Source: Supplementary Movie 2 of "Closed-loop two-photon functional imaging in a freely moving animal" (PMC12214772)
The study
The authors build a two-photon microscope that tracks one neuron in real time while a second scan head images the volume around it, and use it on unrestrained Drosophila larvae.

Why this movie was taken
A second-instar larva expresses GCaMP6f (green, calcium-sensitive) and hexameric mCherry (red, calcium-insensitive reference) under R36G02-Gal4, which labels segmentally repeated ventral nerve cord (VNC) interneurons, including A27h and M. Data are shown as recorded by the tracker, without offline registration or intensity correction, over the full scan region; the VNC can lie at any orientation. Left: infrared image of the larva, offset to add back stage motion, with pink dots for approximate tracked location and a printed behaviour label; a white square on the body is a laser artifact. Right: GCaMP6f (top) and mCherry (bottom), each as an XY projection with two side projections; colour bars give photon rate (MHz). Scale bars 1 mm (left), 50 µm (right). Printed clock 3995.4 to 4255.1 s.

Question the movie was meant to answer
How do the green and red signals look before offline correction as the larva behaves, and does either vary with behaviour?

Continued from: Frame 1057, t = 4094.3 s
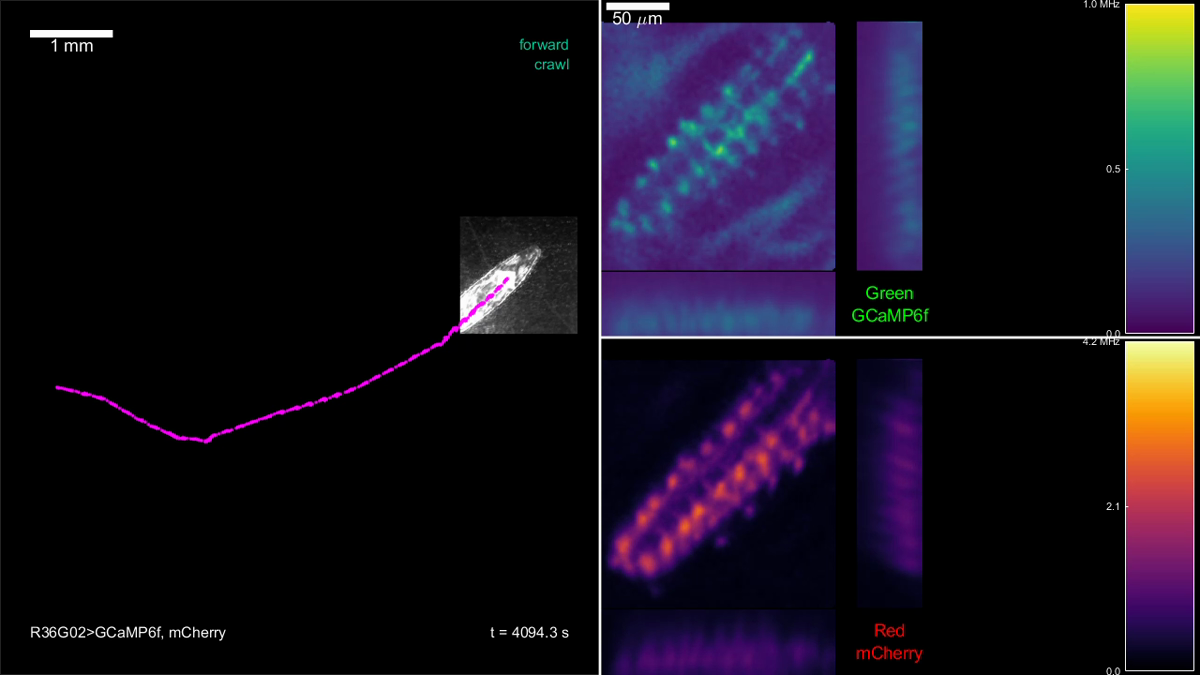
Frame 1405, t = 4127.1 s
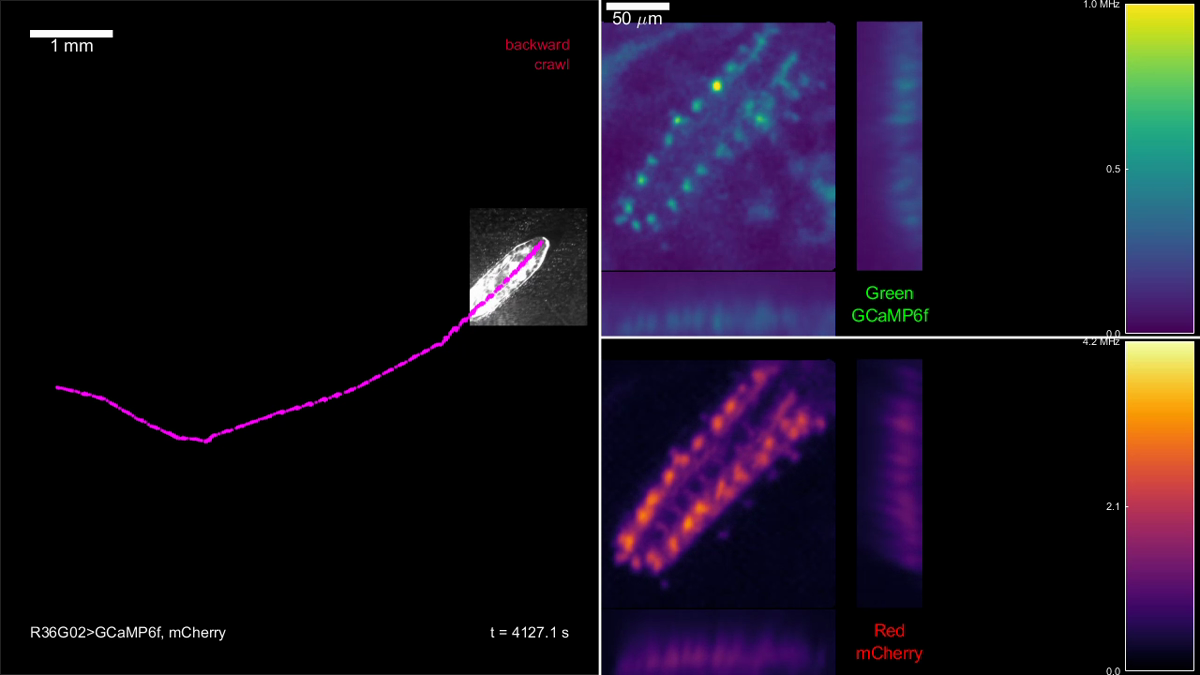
The larva stops, casts its head and reverses. It advances about 0.6 mm through 4110.7 s, when its head is blunt and no behaviour is scored. At 4111.6–4112.5 s it briefly hooks its head to the side opposite its committed turns, then straightens and retreats about 0.4 mm, scored as backward crawling from 4115.3 s.

The calcium waves reverse with it. Forward waves leave the tail near 4096.1, 4099.9, 4102.7 and 4106.4 s. None crosses during the head cast, and the next waves start anteriorly, near 4115.8 and 4121.9 s, reaching the tail side about 1.5–3 s later. mCherry shows no such order, although both markers dim between waves, mostly from motion or depth. These backward waves light mainly the lateral clusters, with little in the bridges that forward waves filled. In isolated nerve cords A27h is active only in forward waves (PMC4829418), so another labelled cell, perhaps M, probably carries them.

Between waves, at 4127.1 s, one anterior cluster far outshines the rest without a matching mCherry maximum. It was already bright before, but brightens further once the larva reverses. The dimmer mCherry row brightens at both blunt-headed moments, supporting posture-linked tilt or depth.

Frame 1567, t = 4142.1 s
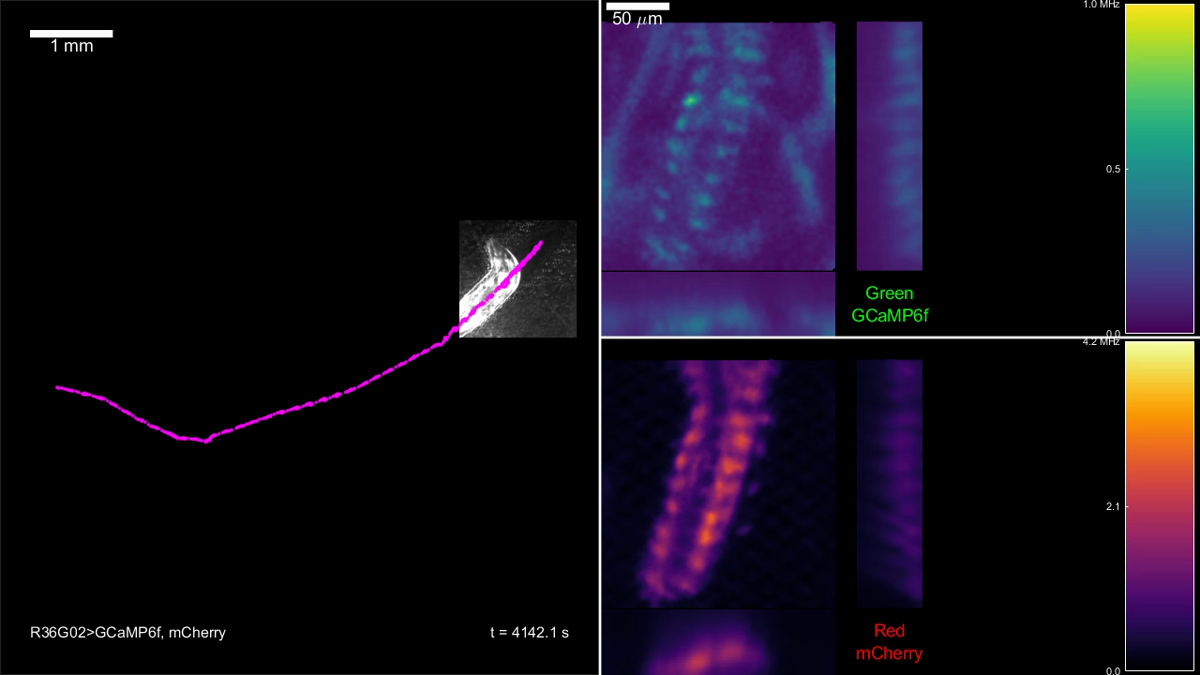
The larva ends its backward crawl by casting its head sharply to one side, probably to choose a new heading. It stays straight and scored as backward crawling until about 4140.6 s, retreating about 0.2 mm net through 4139.8 s, in two steps with slight forward slips between. By 4142.1 s the label is gone and the head is hooked toward the side of both earlier committed turns. The VNC rotates about 25–30 degrees and itself curves.

Two more calcium waves run from head to tail, starting anteriorly near 4128.9 and 4135.0 s and reaching the tail side about 3 s later. Each is followed within about 1–1.5 s by a retreat (peaks near 4133.1 and 4139.2 s), so the tailward activity leads the tailward step. Both markers dim at 4129.5 and 4134.6 s, mostly from motion or depth, but GCaMP6f still favours anterior clusters because a wave is starting there. No wave accompanies the head cast.

The same anterior cluster stays GCaMP6f-bright, though it fades from its reversal level as its mCherry row dims with the bend. That row lies on the inside of the bend and anterior mCherry smears, as expected if the cord rolls or deforms.

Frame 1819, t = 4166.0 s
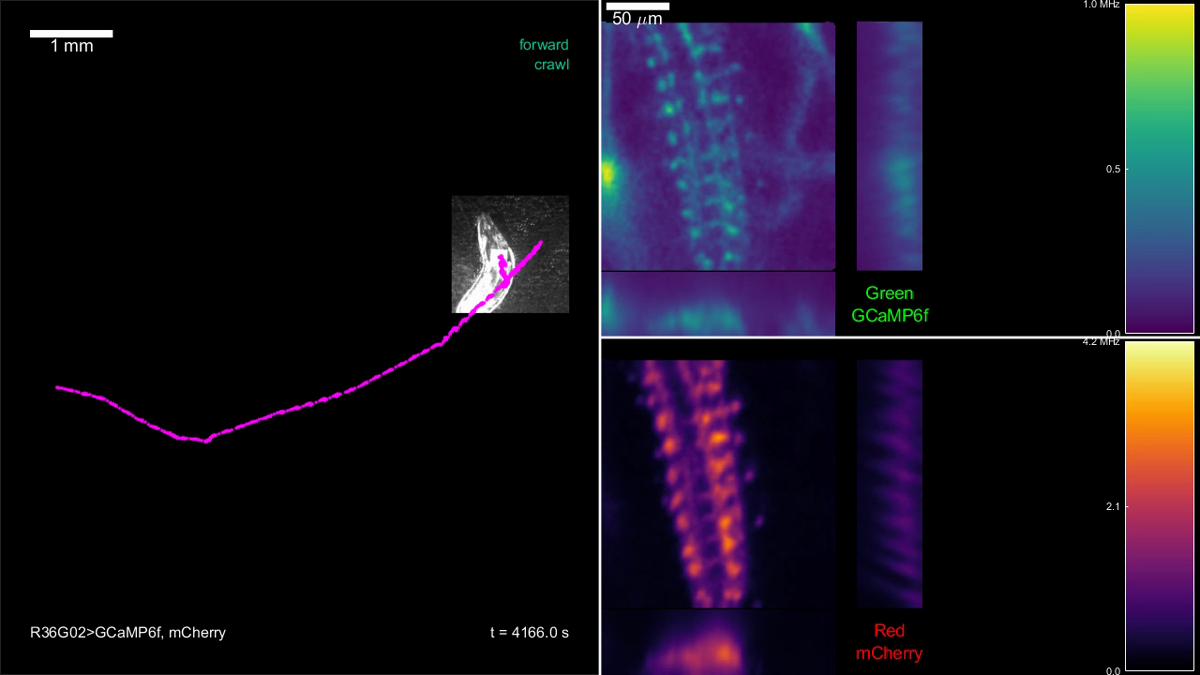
The larva turns its head cast into a slow, tight turn. Its head retracts to a blunt tip at 4146.3 s, bends to the same side again by 4150.1 s, then extends as forward crawl is scored from 4153.3 s. At 4162–4165 s it retracts and casts to that side once more, unscored, before extending again by 4166.0 s. The tracked site gains only about 0.3 mm along the new heading while the rear trunk still lies along the old one, so the larva is redirecting its front before full strides resume. The VNC rotates about 20 degrees by 4150.1 s and about 10 more with the last cast.

Calcium waves stop while the head casts and return, again tail to head, with forward motion: near 4151 to 4154 s, 4156.5 to 4159.8 s, and a new start at 4165.9 s. They are slower and sparser than in the earlier runs. The last cast fills the gap, which explains the broad GCaMP6f fall around 4161.8 s and rise by 4166.0 s.

The dimmer mCherry row nears its partner's brightness as the head retracts and dims as it bends, again fitting cord roll. The persistent anterior cluster still stands out intermittently. A very bright GCaMP6f-channel patch beside the cord has no comparable mCherry signal, so it is probably autofluorescent non-neuronal tissue, perhaps gut.

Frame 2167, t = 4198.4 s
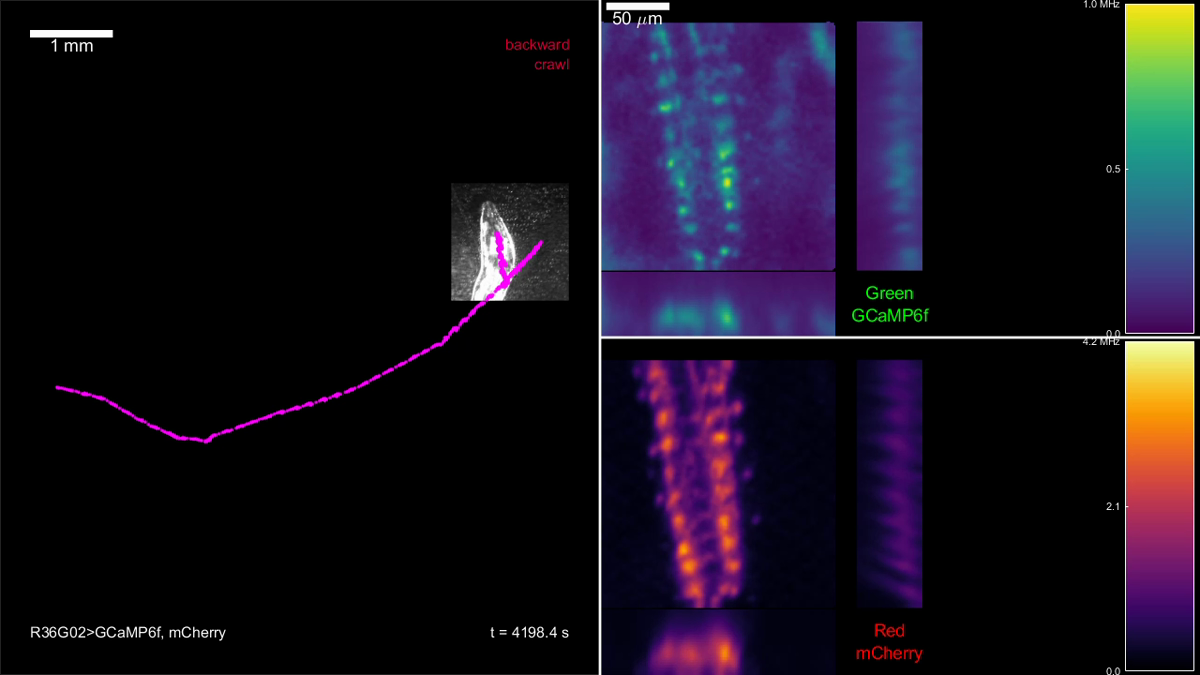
The larva's new heading stalls and it reverses. Its forward run slows to about 0.3 mm in 21.6 s through 4187.6 s, interrupted by a head bend to the favoured side at 4183–4185.6 s, then it retreats roughly 0.15 mm, scored as backward crawl from 4187.9 s. Its trunk has largely straightened behind the head, and the VNC swings modestly.

The calcium record shows the switch. Three waves run tail to head, starting near 4165.9, 4171.5 and 4177.6 s. A fourth starts at the tail at about 4186 s but fades at mid-cord by 4188 s, and 2 s later a wave starts anteriorly (4190.3 s) and runs to the tail by 4193 s, followed by another from 4196.4 s. The forward wave was probably cut off by the command to reverse. The bright left–right pair near the tail at 4193.2 s is the end of one backward wave and the mid-cord brightness at 4198.4 s belongs to the next. mCherry shows no matching order. Backward waves again light mainly the lateral clusters, so M or another labelled cell other than A27h probably contributes.

The bright patch beside the cord fades and returns without mCherry, supporting moving non-neuronal tissue.

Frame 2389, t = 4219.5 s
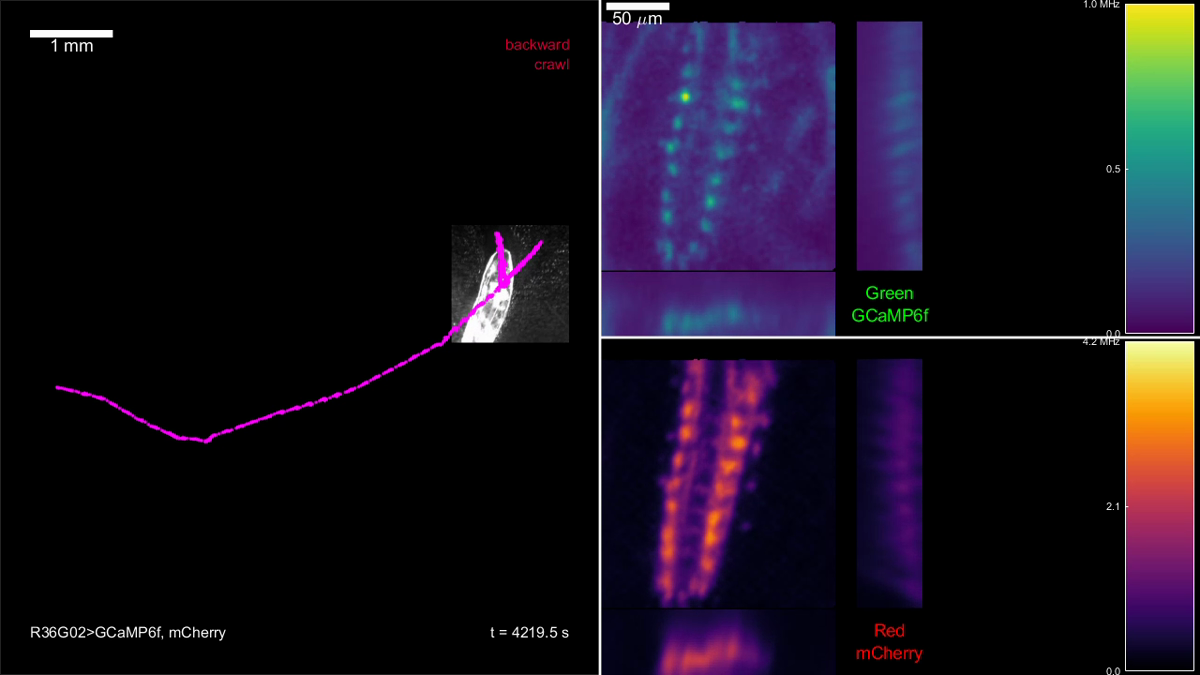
The larva keeps reversing, retreating about 0.5 mm along its trunk in uneven steps (fastest near 4200.6, 4206.7, 4214.2 and 4219.3 s), with brief stalls or slight forward slips between, which mark the gaps between backward strides. Its head realigns with the trunk, and the VNC rotates about 15–20 degrees with it.

Each retreat follows one head-to-tail calcium wave. The first is the wave already under way at 4198.4 s. The others start anteriorly near 4202.9, 4209.9 and 4216.0 s and reach the tail-side clusters about 2–3 s later. The bright pair near the tail at 4205.4 s is the end of one wave and the mid-to-tail clusters at 4212.4 s the end of another, while mCherry stays similarly strong along the cord. Waves therefore recur every 6–7 s and run the way the body moves.

Both markers dim at 4202.1 and 4215.7 s, and each time the same diffuse mCherry-free patch appears beside the cord, suggesting a repeated posture in which tissue and cord shift together. The anterior cluster is bright at 4208.7 s and again by 4219.5 s, both between waves, so its brightness is not simply the wave passing it.

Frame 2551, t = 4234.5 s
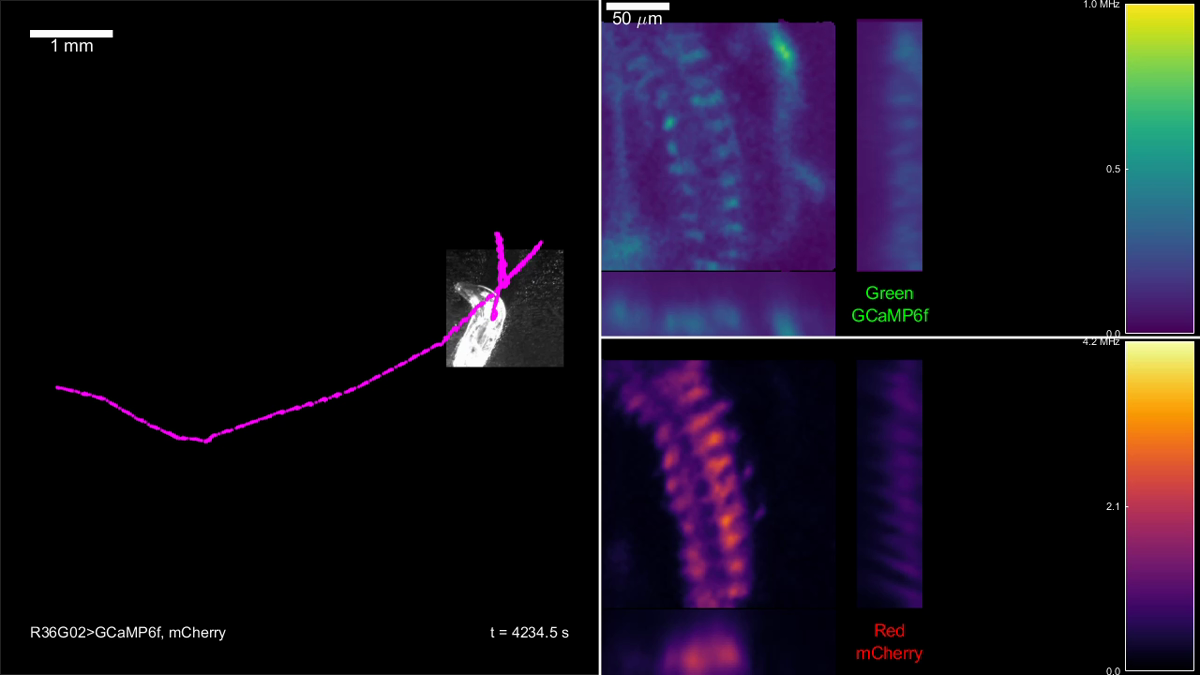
The larva ends its reversal with another sharp head cast to the side it favoured in earlier turns, probably to choose a new heading. It retreats about 0.4 mm net, nearly stalling through 4224.1 s and again at 4227.0–4229.3 s. Backward crawl stops being scored after 4231.5 s, and by 4232.1 s its head is blunt. The head is hooked by 4234.5 s, and the VNC curves and rotates about 25 degrees with it.

Two last head-to-tail calcium waves run at about 4220.7 to 4223.1 s and 4227.3 to 4229.6 s, each followed by a retreat 1–2 s after it reaches the tail side. The stalls are thus the times when a wave is under way, and the step comes at its end. Both markers dim at 4227.0 s, mostly from motion or depth. After the second wave no new one starts. GCaMP6f falls at 4232.1 s while mCherry stays strong, so calcium drops as crawling stops, much as in the first pause.

With the cast, anterior mCherry smears and the inner row dims, repeating the earlier bend effect. The same anterior cluster remains relatively GCaMP6f-bright at 4232.1 s and then dims with its row.

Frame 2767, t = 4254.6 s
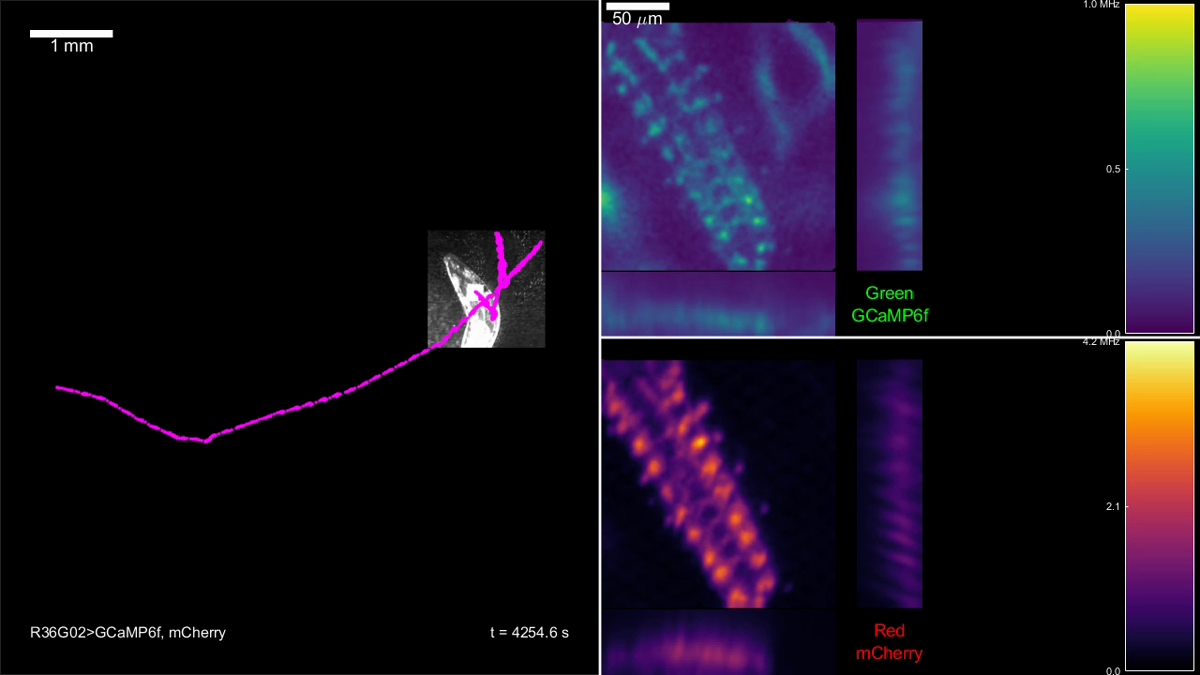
The larva turns its head cast into a slow forward restart. Its head stays hooked through about 4238 s, then extends as forward crawl is scored from 4239.9 s. The tracked site gains only about 0.3 mm net, with a backward slip near 4245.5 s as the head retracts and casts to the same side again, unscored, until 4247 s. The rear trunk remains on the old line, and the VNC rotates about 20 degrees overall.

Calcium waves again run tail to head. None crosses while the head is cast, then one runs from about 4239.9 to 4242.7 s, the second cast falls in a gap without waves, and another runs from 4248.8 to 4251.2 s. A third begins at the tail near 4253.5–4254 s, which explains why GCaMP6f peaks there at 4254.6 s whereas mCherry peaks farther forward. Wave direction has followed the larva back to forward crawling.

As the head extends, mCherry in the inner row and smeared anterior clusters recovers, again fitting reversible roll or deformation. Both markers dim at 4248.0 s, mostly from motion or depth. Raw mCherry varies strongly with behaviour, so GCaMP6f needs that reference before its brightness can be read as activity.

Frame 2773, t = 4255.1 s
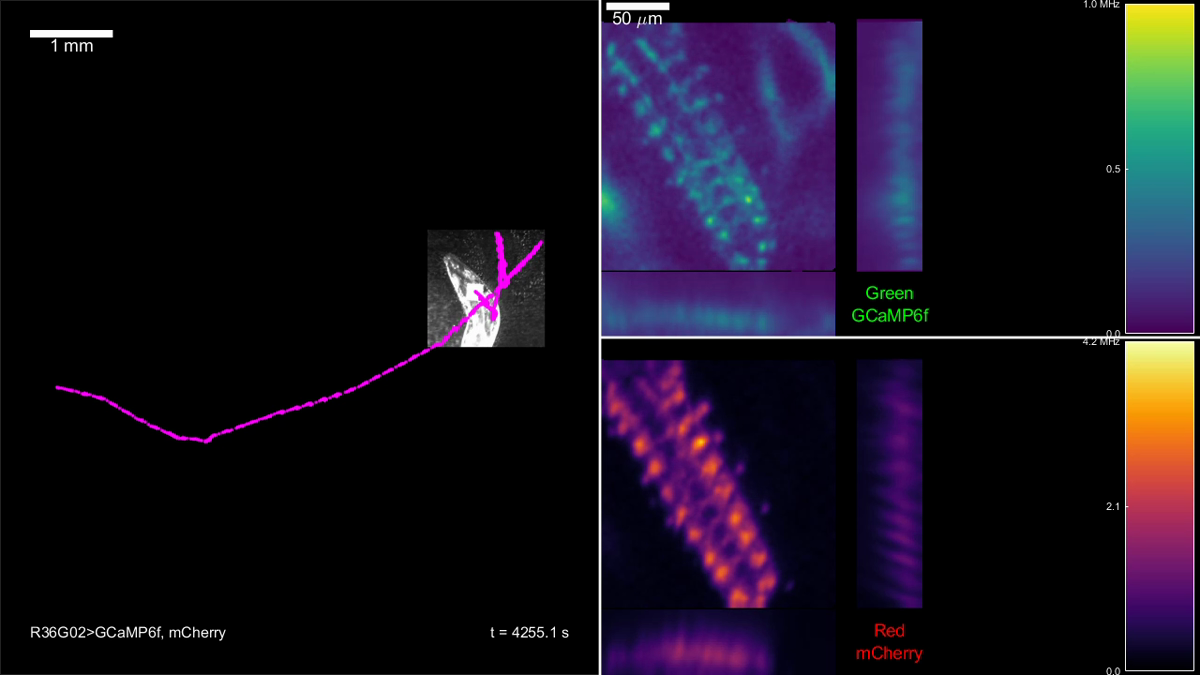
The larva is essentially still over this last half second. Head, trunk, tracked site and VNC keep their positions, and no behaviour is scored at either moment, so the forward restart is at least briefly between visible steps.

The cord is not still, because the forward calcium wave that began at the tail is advancing. GCaMP6f starts to fall at the most tailward of its bright segments and rises in the next ones toward mid-cord, while mCherry keeps its maximum farther forward with only flicker-sized changes. This slow headward creep matches the first half second of earlier waves during forward crawling, so it is activity rather than a steady local difference or a lingering signal. Because body steps came after the wave had travelled along the cord, a stationary larva with a wave at its tail is probably just starting another stride, although the clip ends before any step. Stable posture accompanied by stable mCherry fits the earlier reading that its large swings come from movement.

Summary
The larva crawls by passing contraction waves along its segments, driven by repeated VNC circuits in which R36G02 labels some interneurons. It crawls forward, with one pause (4013–4022 s), until about 4110 s. Waves are about 2 s apart until 4057 s and lengthen to 3.3 s by 4070 s. Two head sweeps become new headings (4027.3–4038.0 and 4068.0–4079.8 s). It then casts its head, reverses (4115.3–4140.6 s), turns slowly with repeated casts, reverses again (4187.9–4231.5 s), and makes a halting forward restart.

GCaMP6f shows the underlying rhythm directly. Each forward stride has a calcium wave travelling tail to head, and each backward stride has one travelling head to tail: four waves in the first reversal and seven in the second, each followed by a retreat. Waves stop during the long pause and in the head casts that interrupt crawling. The VNC also rotates and deforms with the front of the body, which changes both markers.

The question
The movie answers this clearly. Before correction, both markers resolve paired segmental clusters at many cord orientations (3995.4, 4038.0, 4198.4 s), and both vary with behaviour, but differently. mCherry, which does not sense calcium, dims within strides, by a few percent of its cord average in early forward crawling and about 10% in reversals. It also dims in the inner row or smears anteriorly during head bends (4027.3, 4068.5, 4142.1, 4234.5 s). It does not travel along the cord, so shared dimming is mostly mechanical or optical.

GCaMP6f carries these artefacts plus activity. It travels headward in forward crawling (such as 4083–4109 s) and tailward in reversals (such as 4190–4230 s), and its cord average falls about a third in the first pause while mCherry does not. A GFP control of the same driver dims with mCherry as the larva moves, but its green-to-red ratio changes about six times less. Similar GFP controls lack the posterior-to-anterior progression (PMC10303936). The waves are visible even in the raw signal, though single clusters still need the mCherry reference.

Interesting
1. Forward waves fill the bridges between the rows, whereas backward waves light mainly lateral clusters. Different labelled cells probably carry the two directions. In isolated cords A27h is active only in forward waves (PMC4829418), so the backward cells may be M. High confidence in the difference, low in identity. A cell-specific driver would test it.

2. Just before the second reversal, a forward wave starts at the tail (4186 s) and dies at mid-cord by 4188 s, and a backward wave starts anteriorly at 4190 s. A reversal command may cut a wave short. It is one clear event. Many reversals, recorded with a backward-command neuron, would tell.

3. One anterior cluster has a persistently high GCaMP6f-to-mCherry ratio, near 1.0 in the 4085–4110 s run, about 1.4 in the first reversal and lower in the last cast. It is often bright between waves. It could be a cell with lasting, state-dependent activity or a high indicator level. Moderate confidence; a calcium-insensitive green control in the same cell would separate these.

4. Seven clear head-bend episodes (about 4027, 4068, 4142–4150, 4163, 4184, 4234–4238 and 4246 s) go to one side and only two brief ones (4082 and 4112 s) to the other. This could be an individual bias, arena cues or chance. Low confidence; long recordings of many larvae in uniform arenas would tell.

